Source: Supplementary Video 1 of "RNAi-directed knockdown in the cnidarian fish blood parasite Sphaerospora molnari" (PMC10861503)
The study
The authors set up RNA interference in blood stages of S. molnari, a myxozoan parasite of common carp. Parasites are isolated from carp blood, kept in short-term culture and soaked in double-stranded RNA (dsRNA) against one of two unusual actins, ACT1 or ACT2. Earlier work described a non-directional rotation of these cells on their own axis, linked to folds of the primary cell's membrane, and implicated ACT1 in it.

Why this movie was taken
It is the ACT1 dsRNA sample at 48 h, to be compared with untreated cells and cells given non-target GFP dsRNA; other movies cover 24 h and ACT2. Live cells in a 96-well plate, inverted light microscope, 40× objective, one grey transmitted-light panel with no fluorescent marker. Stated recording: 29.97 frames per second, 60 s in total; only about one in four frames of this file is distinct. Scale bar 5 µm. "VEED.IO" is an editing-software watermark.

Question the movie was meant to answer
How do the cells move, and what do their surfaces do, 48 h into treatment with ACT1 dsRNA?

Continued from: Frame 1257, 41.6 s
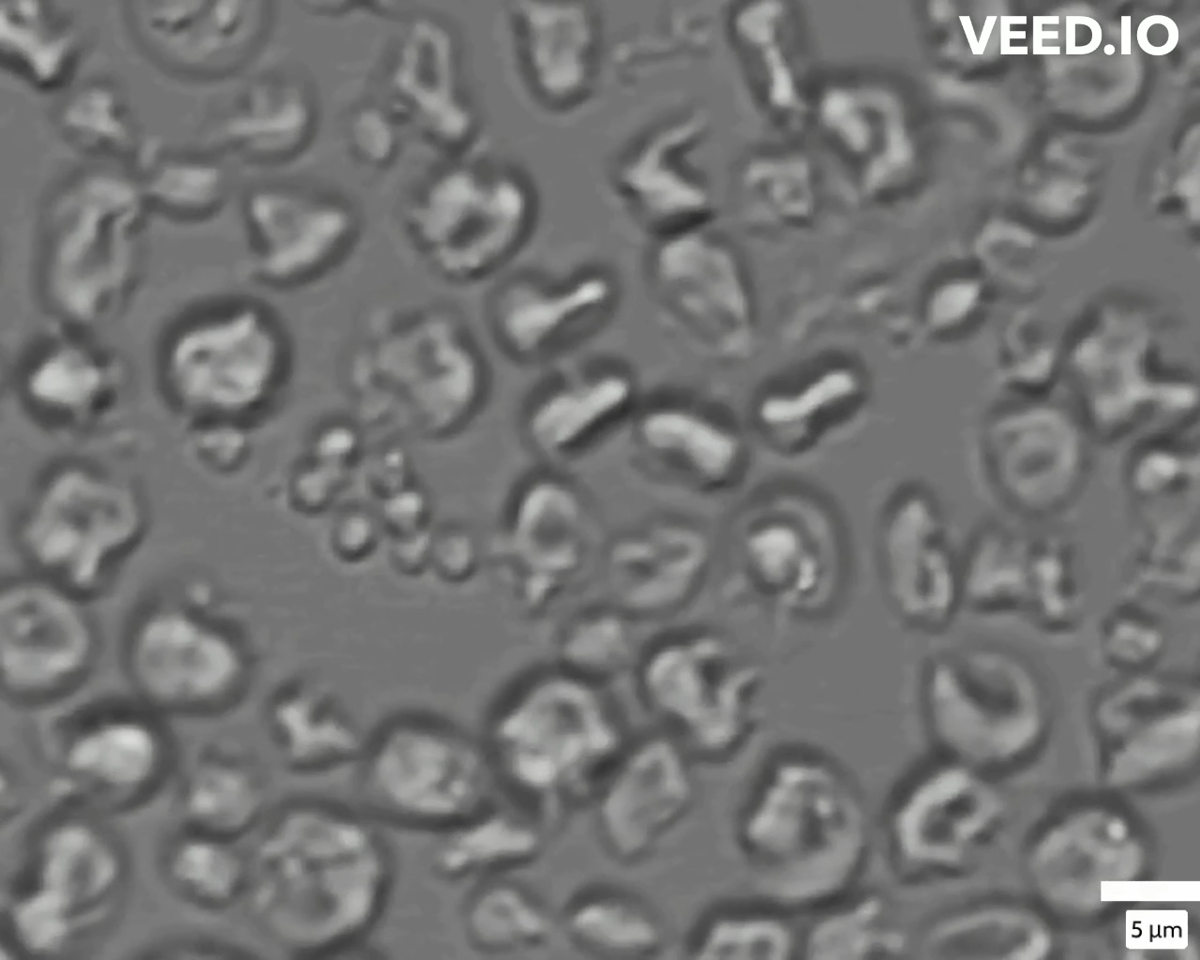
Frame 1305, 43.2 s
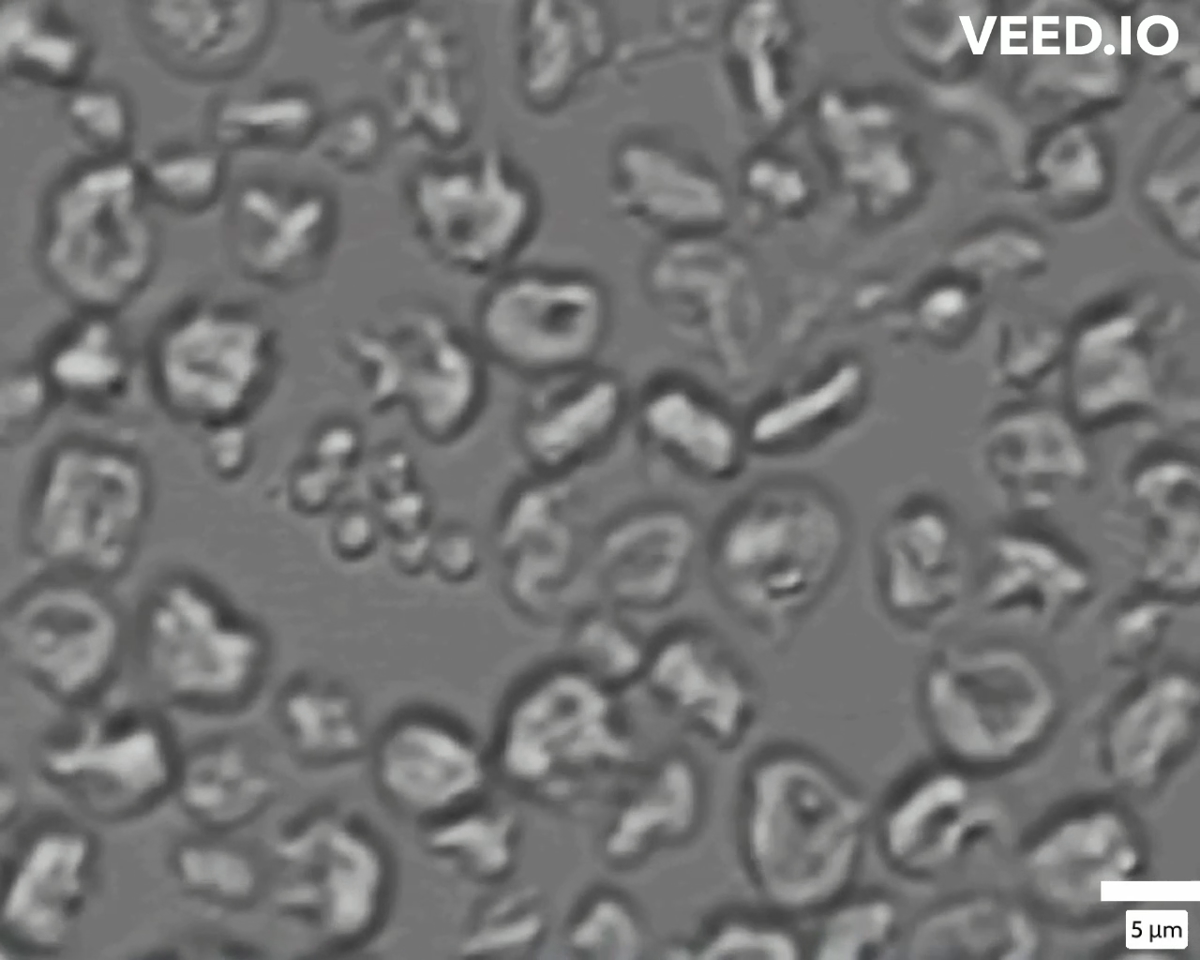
The contents of the large granule-bearing cell appear to turn inside a primary cell that stays put. Its granule cluster continues past the inner body's flank to the base by 43.2 s, swinging from nearly upright to nearly horizontal as though carried clockwise around that body. A faint tail on the cell's lower margin barely moves, so internal rotation or cytoplasmic flow fits better than the whole cell turning. The inner body also widens and loses its sharp edge, so tipping or spreading may contribute.

Fast refolding continues elsewhere. The crescent-marked cell narrows to a lens at 42.1 s and reopens by 42.4 s. A club-shaped cell spreads a sheet around its bright knob from 42.4 s and becomes an oval with a central pit by 43.2 s, so the club was probably a folded or edge-on sheet. The dumbbell-like rod forks at 41.9 s, then slims to a smooth blade. Near the round bodies, one parasite raises a thin spike at 42.1 s and has lost it by 43.2 s, again showing prompt reversal, probably through cortical actin.

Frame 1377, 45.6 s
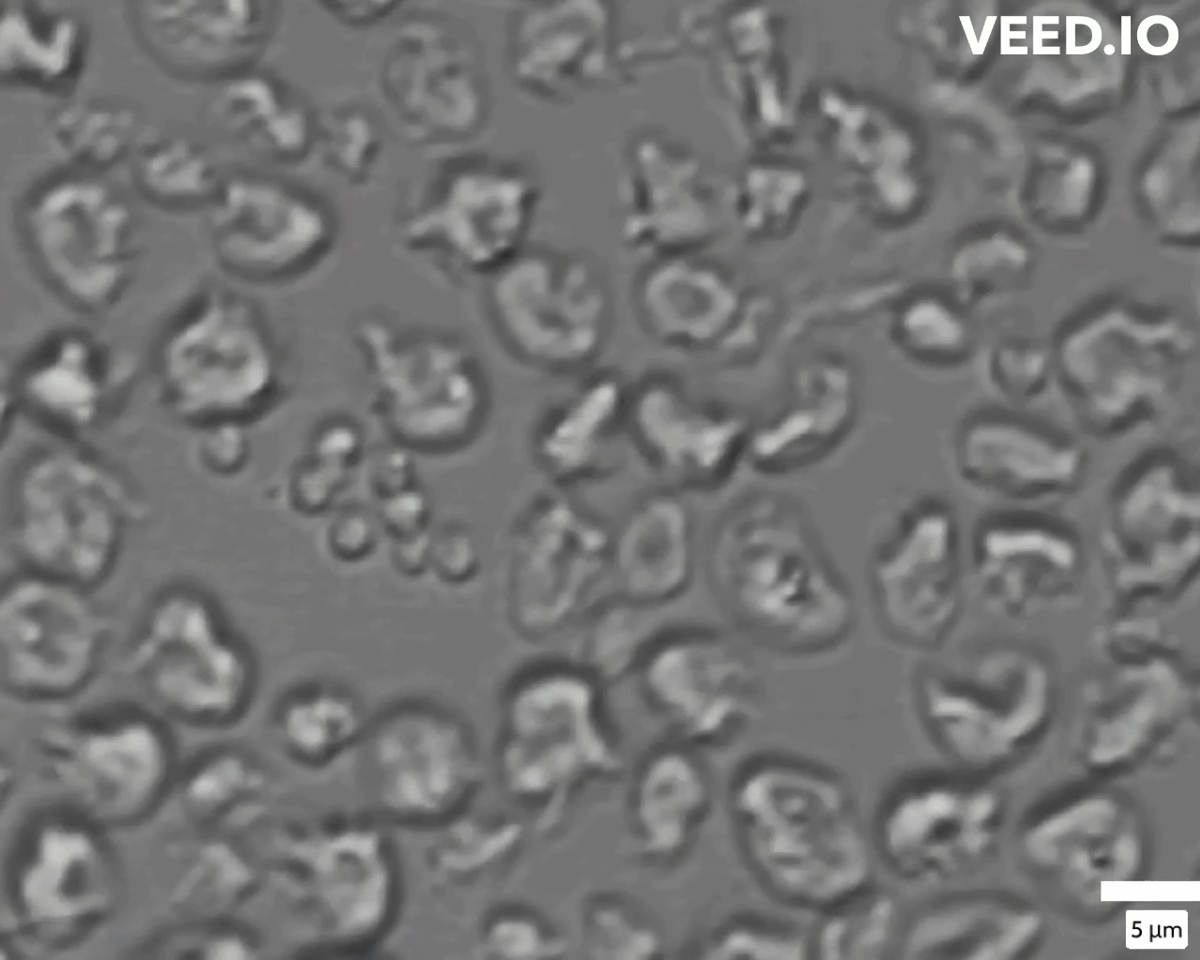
The large granule-bearing primary cell now seems to rock back rather than keep circulating its contents. Its granule cluster stays near the inner body's base but pivots counterclockwise from nearly horizontal to steeply oblique by 44.8 s, while the faint tail on the lower margin shifts the same way round and broadens into a lobe by 45.6 s. Because surface and contents shift together, partial turning of the whole cell, perhaps 40°, is now about as likely as the internal rotation I favoured just before; a fold moving along the margin while the granules tumble could look similar.

Other primary cells fold and unfold gradually. The crescent-marked cell toward the lower right, nearly a disc at 43.3 s, is notched by 43.8 s and deepens into an open crescent by about 45.2 s, probably by local cortical contraction, while a cell with X-shaped ridges opens into a bowl. The smooth blade bends repeatedly before a sheet appears along one side by 45.6 s, so it too was probably folded or edge-on. Motility still shows no obvious decline.

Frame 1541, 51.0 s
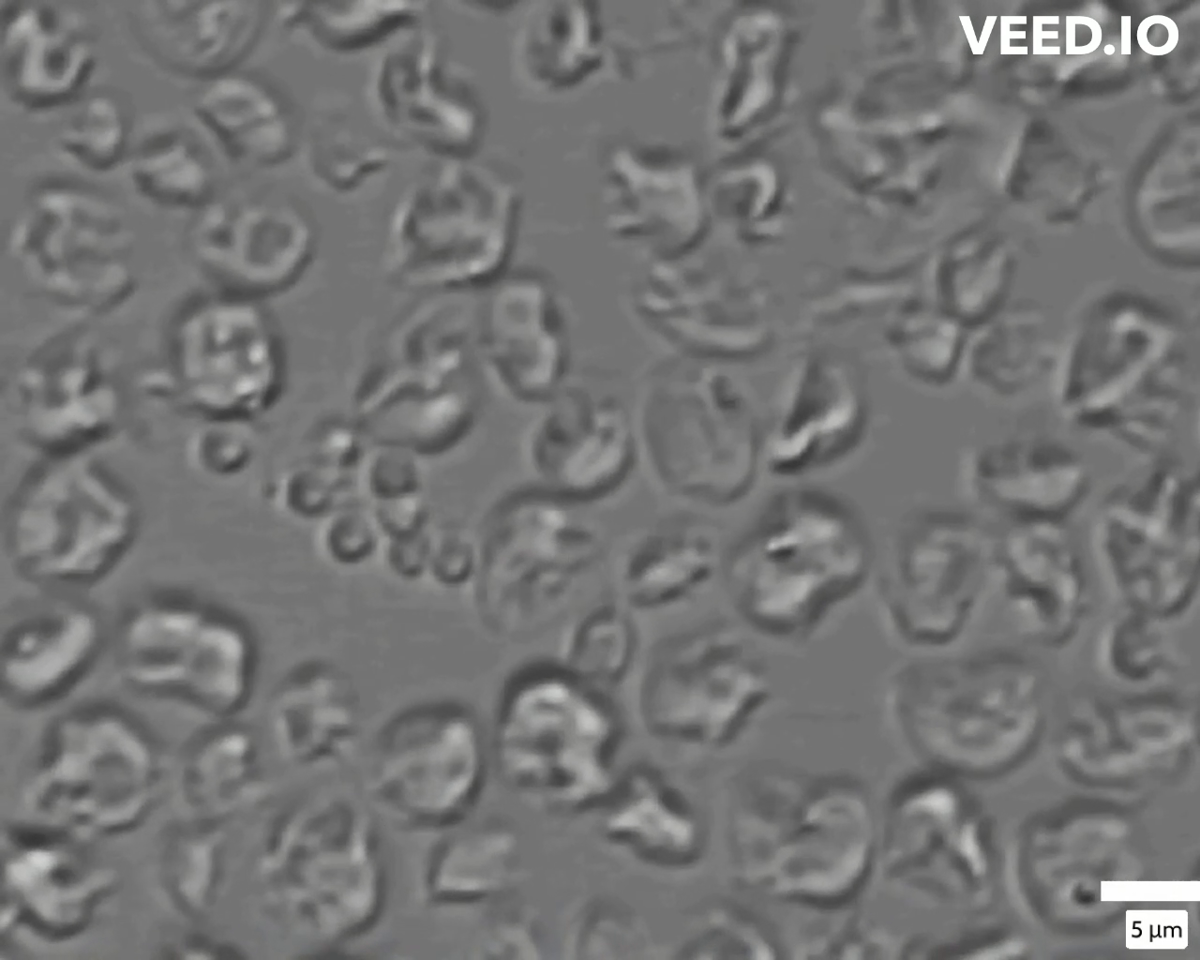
The primary cells can hold an unfolded state for seconds, not just pass through it. Above the large granule-bearing cell, a bent, ridged parasite opens into a smooth disc by 46.5 s, widens into an oval and keeps that outline through 51.0 s. The crescent toward the lower right likewise fills in by about 48 s and stays broad. Relaxation of cortical actin probably lets the membrane spread. Their fainter look is weak evidence for thinning, because even the inert round bodies change contrast from about 47 s, which points to a focus shift.

The granule-bearing cell widens until about 49 s, then contracts into a notched, lobed form. Its granules move about 2 µm from near the base, across the middle, toward the upper flank, so the rocking back I described does not continue. Crossing the middle fits rolling or internal displacement better than turning in the image plane.

Below mid-field, a small oval becomes hooked by 49.2 s and star-like by 51.0 s: active folding persists alongside these calmer cells.

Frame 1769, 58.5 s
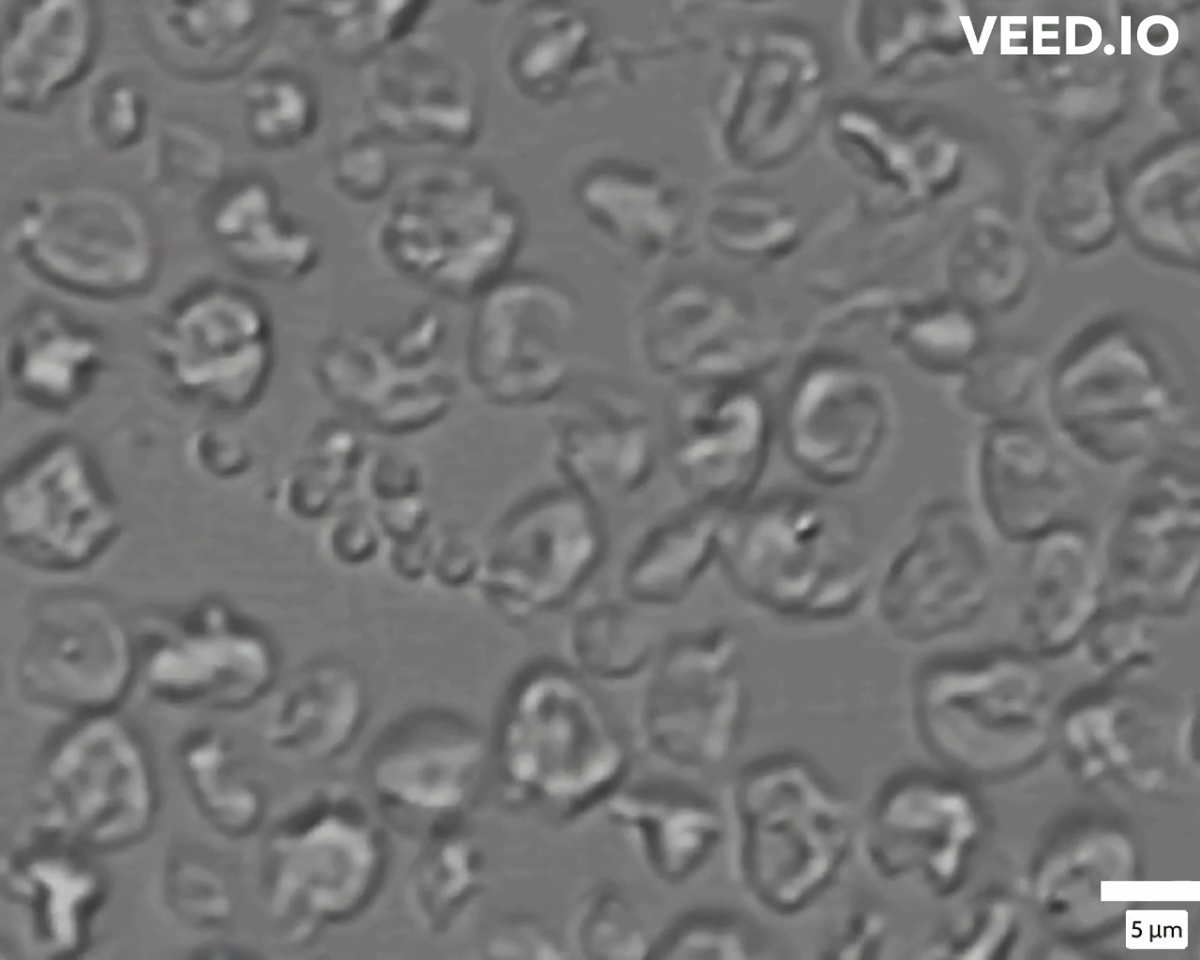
The primary cells keep cycling between folded and spread states, with no sign of running down as the recording nears its end. Above the granule-bearing cell, the smooth disc that had stayed open narrows and is compact and ridged by 54.8 s, so its calm phase was a reversible pause. Its bent neighbour does the opposite: it straightens into a rod by 53.5 s, gains a sheet along one side by 56.0 s and is a disc by 58.5 s. Cortical actin relaxing to let a folded sheet open probably explains this, though a disc tipping from edge to face would look similar.

In the granule-bearing cell, the granules cross to the opposite flank by 54.8 s, then climb back about 2 µm by 58.5 s while the cell stays in place. That reversal favours rocking or internal displacement over sustained rotation. The cell also tapers toward its small neighbour at 54.8 s and rounds up by 56.0 s; they appear to touch at 58.5 s, but adhesion is unproven.

Vigorous motility therefore persists at 48 h; whether ACT1 dsRNA weakened it needs the controls.

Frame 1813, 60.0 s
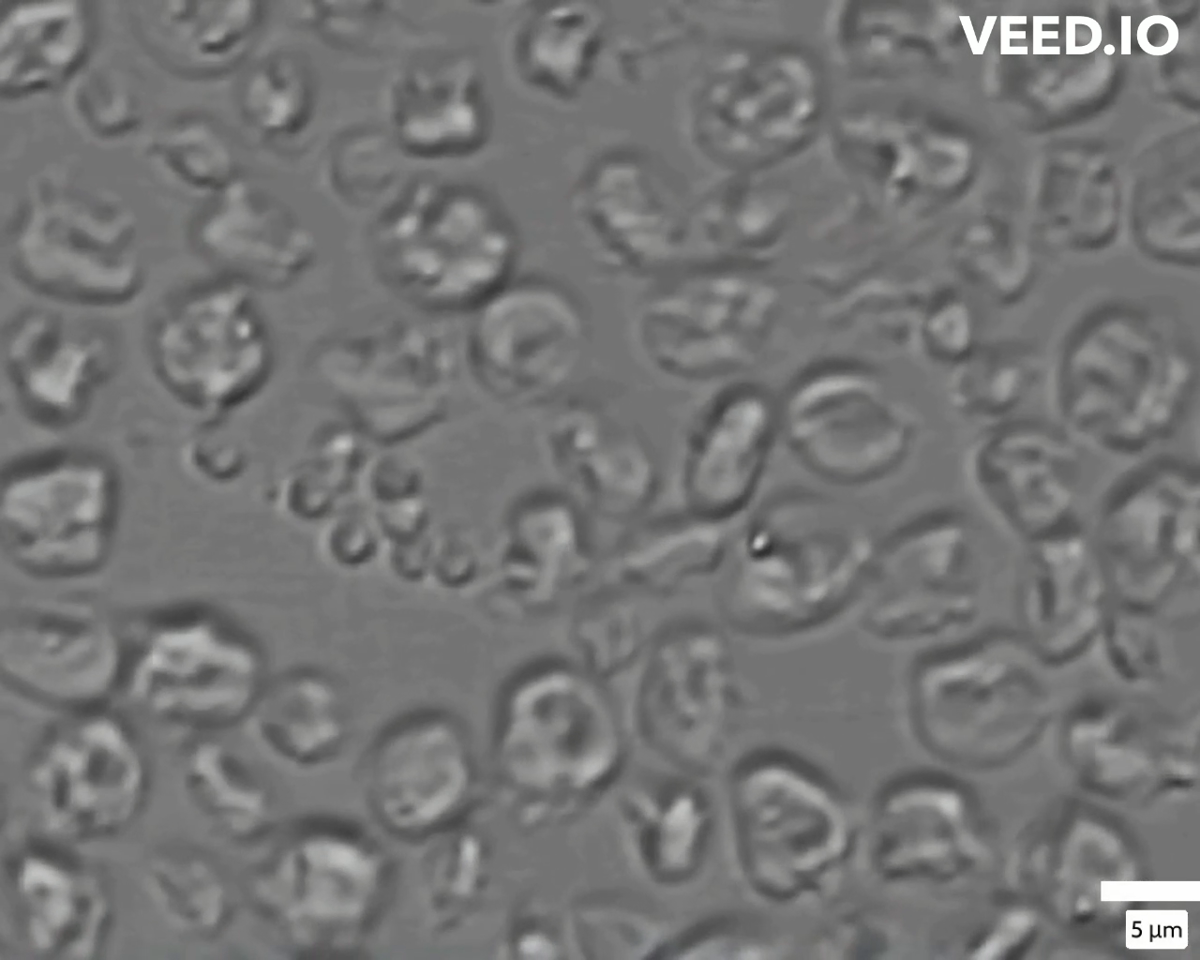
The primary cells are still strongly motile as the recording ends, and the granule-bearing one appears to rock again. Its granules stay near the top until about 59.0 s, then slide counterclockwise some 2 µm toward the flank facing the small neighbour. A bright fold on the opposite side ends higher, as expected if the cell turned partway, but it fades in between and may not be the same fold. This last swing is weak evidence by itself; the strongest case for turning in this cell remains the circuit of about one full turn its granule made between about 15 and 25 s.

The small neighbour slims to a blade without shifting much, so their contact remains no evidence of firm adhesion. Just above, a lobed cell stretches, kinks at 59.5 s and is a smooth rod by 59.8 s, while the cell beside the inert round bodies crumples from a broad oval into a narrow, notched form. Cortical actin contraction probably drives both, though tilting could contribute.

ACT1 dsRNA has thus not abolished folding by 48 h, nor all turning; without ACT1 measurements, a partial effect remains possible.

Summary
*Sphaerospora molnari* blood stages consist of a primary cell enclosing secondary cells. The primary cell's membrane repeatedly folds and spreads, probably through cortical actin remodelling. Forty-eight hours into ACT1 dsRNA, most primary cells did this throughout the minute while largely staying in place. Surface patterns partly returned about once a second (0.9-1.1 per second in the middle half of 27 cells), with neighbours out of step, so the rhythm is probably set within each cell. Horns and spikes formed and vanished within about a second (26-29 s, 40-42 s), and one broad cell opened and closed a deep cleft in about a second (28.9-29.9 s). Slower changes included a flank spreading and retracting (32-35 s). Rods opened into sheets (33 s, 53-58 s), and some cells stayed smooth for seconds before refolding (46-55 s). One large parasite carried a granule visible for most of the minute: it rocked at first (0-15 s), made about one clockwise circuit (15-25 s), reversed (26-29 s), then went back and forth until 60 s. A cluster of small round bodies stayed inert, so drift or flow does not explain the motion. Activity showed no obvious decline.

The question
This movie answers it partly. It clearly shows cells moving in place by rapid, reversible folding: mixed shapes at 0.0 s become different horns, crescents, rods and discs at 25.4, 33.6, 43.2 and 60.0 s. The authors' caption reads this recording as loss of axial motility with continued fold formation, and the controls as normal tumbling. Continued folding is plain. Loss of turning is not complete, because the granule-bearing cell appears to make about one turn in 9-10 s; most other cells lack a landmark. Untreated and GFP dsRNA cells at 48 h fold with a similar rhythm, about 0.9 per second, so folding is not obviously slower. Net turning estimated from the motion of surface detail was about 12° per 4 s here and in GFP dsRNA cells, and about 22° in untreated cells. Folding contributes to that estimate and there is one field of each, so no specific loss can be shown or excluded. Flat cells tipping from edge to face can mimic folding, and nothing here measures ACT1 knockdown. By the scale bar these cells are about 5-6 µm wide, smaller than the 8-49 µm published for this stage (PMC5159882), so distances in micrometres are provisional.

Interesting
First, many fingers and rods may be one folded membrane sheet. Forks filled into fans (39.1 s) and a rod opened into a disc (53.5-58.5 s). I am moderately confident, since tipping could look similar. Fast three-dimensional imaging with a membrane dye, plus live actin labelling if feasible, would test it.

Second, one parasite's granule circled clockwise from the left flank at 15 s over the top (18.7 s), far flank (20.8 s) and base (about 22.5 s) to the left again at 24 s, then reversed. Changing direction is typical of the tumbling described in untreated parasites (PMC5159882). The path is fairly clear, weakest at the base; whether the whole cell or only its contents turned is uncertain. Tracking granules, secondary-cell nuclei and surface-bound beads together, in many treated and control cells, would separate these and test the loss of axial motility.

Third, the round bodies stay inert beside active cells. Similar immobile round bodies appear in the untreated, GFP dsRNA and 24 h ACT1 recordings, so they are not specific to this treatment. They could be secondary cells released from lysed primary cells, which earlier work saw in culture and which contain less actin than primary cells (PMC5159882), or blebs or debris. Their inertness is clear, their identity a guess. Nuclear, viability and actin stains would help, as would following them in culture.

